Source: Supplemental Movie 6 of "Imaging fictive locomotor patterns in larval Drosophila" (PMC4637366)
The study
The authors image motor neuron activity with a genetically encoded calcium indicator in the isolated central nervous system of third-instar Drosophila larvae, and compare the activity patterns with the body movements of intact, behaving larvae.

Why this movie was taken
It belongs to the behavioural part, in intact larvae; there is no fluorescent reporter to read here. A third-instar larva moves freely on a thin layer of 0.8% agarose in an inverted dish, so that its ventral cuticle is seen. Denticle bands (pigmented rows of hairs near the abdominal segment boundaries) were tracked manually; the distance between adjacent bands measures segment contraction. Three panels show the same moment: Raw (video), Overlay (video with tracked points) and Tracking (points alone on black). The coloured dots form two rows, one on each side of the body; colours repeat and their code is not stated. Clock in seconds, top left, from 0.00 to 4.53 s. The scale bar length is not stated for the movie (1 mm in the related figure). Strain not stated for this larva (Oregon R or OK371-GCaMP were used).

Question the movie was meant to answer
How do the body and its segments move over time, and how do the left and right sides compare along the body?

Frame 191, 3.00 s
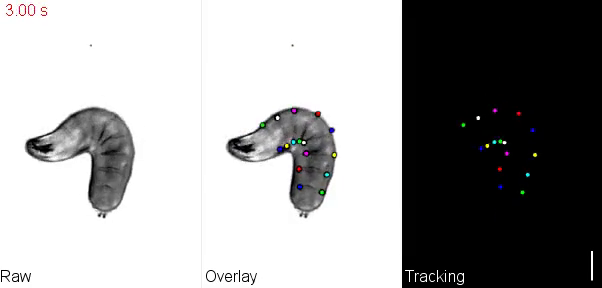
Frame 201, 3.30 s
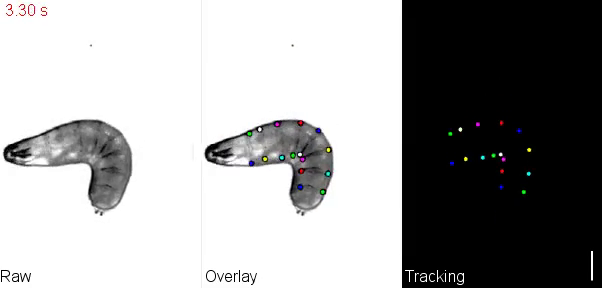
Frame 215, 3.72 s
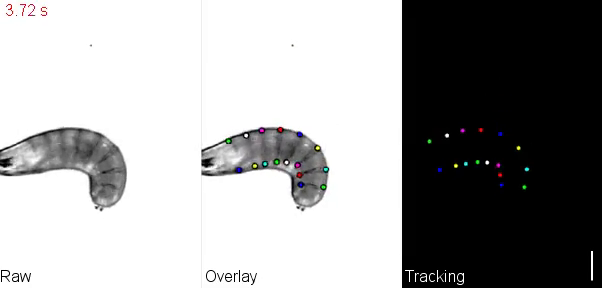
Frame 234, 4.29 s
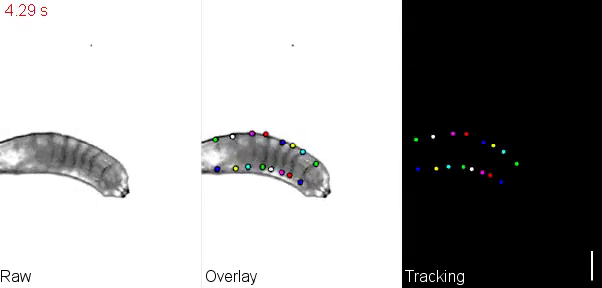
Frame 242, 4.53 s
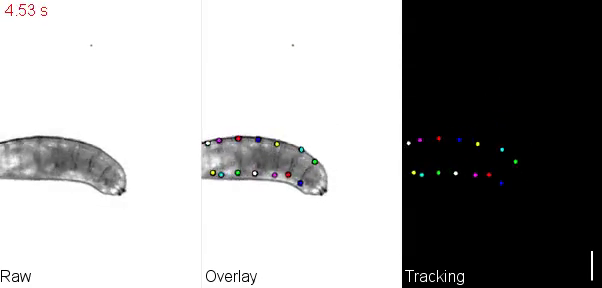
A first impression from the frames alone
Front and tail contraction rhythms uncouple: the front closes about every 0.6 s while the tail misses a cycle. Frames: before the turn, tail contractions recur about every 1 s and each front contraction follows one. After the turn starts, the tail stays planted and long until about 4.02 s, a gap of about 2 s. The first interval still closes on both sides at about 3.27, 3.90 and 4.47 s. Established: central circuits can order segmental activity, and forward waves normally start at the tail. Inference: anterior segments may have their own rhythmic drive, or be re-excited by feedback, when the posterior start is withheld. Only three front events are seen, and the first bands leave view near the end.

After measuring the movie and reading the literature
After a sharp turn, waves start mid-body
After one sharp turn, this fly larva closed its front segment twice while its tail stayed still, at least once as the end of a short wave begun in mid-body, a behaviour already described in 2011.

A missing test first: whether these front closings are muscle-driven, and whether they recur in other turns, cannot be checked here. There is one larva and one turn, with no muscle or neural signal.

A crawling larva normally steps by a wave from tail to head. Here it makes two normal waves, starts a third that fades, then bends sharply. The first reader saw the front abdominal segment keep closing while the tail waited, and asked whether the front has its own rhythm.

The basic facts hold. The tail contracts at 0.0, 1.14, 2.16 and 4.20 s, so about one cycle is missed, and the first interval closes to about half its resting length on both sides at 3.27, 3.9 and 4.47 s. Optical flow in the Raw panel also shows steps confined to the front.

But two of the three closings, not three, lack a tail contraction. The 4.47 s closing ends a wave that left the tail at 4.2 s. The 3.9 s closing ends a wave that began in A5 at 3.60 s on the outer side; on the inner side the order is clear only from A3 forward. The tail is planted, but its inner side shortens as the bend arrives.

Three front-only steps occur, reaching back to bands 3 or 4, 3, and 5; then all bands move. The flow travels forward clearly in one of the three, at 3.7 s. The 3.3 s step is only weakly ordered and the 3.0 s step not at all, so both could be the front being drawn out as the head extends. Meanwhile the bend stays near one place and shifts to more posterior segments: the front walks out of the bend and pulls the rest round.

In straight crawling (S5, one larva), 6 of 6 assessable front closings followed a tail closing.

The source paper does not report restart at the bend. Fig. 8B plots a tail pause in a turn, without evident extra two-sided front closings; Fig. 6 shows that forward waves can start ahead of the tail in the isolated nervous system. Lahiri et al. (PMC3156121) described the behaviour in 2011: after large head sweeps waves tend to start at the bend, and each pulls more segments round the pivot.

So one closing is a known kind of partial wave, the other is ambiguous, and a separate front rhythm is neither needed nor excluded by two events. Faster recurrence of short waves stays a weak lead, since normal crawling already reaches about 0.6 s per cycle (Fig. 9H).

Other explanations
Head-extension step or passive movement: about 40% for 3.27 s, about 10% for 3.9 s. For: the 3.0 and 3.3 s steps are almost simultaneous over bands 1-3 and the head is extending. Against, at 3.3 s: the head tip advances from x=25 to x=4 between 3.0 and 3.18 s, then nearly stalls (4 to 3 px) to 3.30 s while the front bands step; this is limited because the head soon meets the frame edge.
Independent front oscillator, about 5%: against, of three closings one belongs to a tail-led wave and one to an A5-to-A1 wave; for, the 3.27 s closing is not shown to travel, and isolated anterior brain plus thorax can be rhythmic under oxotremorine, though isolated anterior abdominal segments were not (abstract). Two events cannot exclude it.
Weak tail burst before each front closing, about 3%: outer A7 has a 2.3 px dip at 3.66 s, after A5 (3.60 s); rear bands advance 0.7-2.7 px.
Tracking artefact, under 3% for the steps (raw flow).
Central restart versus sensory feedback: untested.

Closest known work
Nearest: PMC3156121 (Lahiri et al. 2011), opened (text and legends, not its images). Same: after large head sweeps (>90 degrees) the first wave tends to start near the bend (A3 in the legends of its Figs 7-8), and each later wave starts in the bent part and pulls segments round the pivot over 4-6 cycles; sensory feedback is suggested. Differs: muscle fluorescence, 8 Hz, thermotaxis. It says head sweeps always began after the previous peristalsis cycle ended; here the third wave faded in mid-body as the turn began. Left as new: at most the spacing of the short steps, not established.
PMC4446794 (Berni 2015), opened: turn asymmetry starts in the thorax; passages read do not cover waves restarting at the bend.
PMC9018013, opened in part: several rhythm-generating sites.
PMC6636753, opened in part: mechanical model coupling crawling and bending.
PMC4637366 (source), opened: latent initiation sites.

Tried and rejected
My first version called all front-only steps partial waves; timing of raw flow supports this for 1 of 3, so I narrowed it. It also said 7 A7 and 7 later A1 closings in S5; the paired count is 6 of 6. Merged inner dots in frames 184-193 were interpolated; they precede the two closings. Tail burst before the closings: not supported. Repeated frames: none (minimum difference 0.95). S2 stills have no body geometry and cannot separate central from feedback causes. Searches on turn-related wave initiation and wave frequency gave Lahiri as the direct match and nothing found on shorter periods.

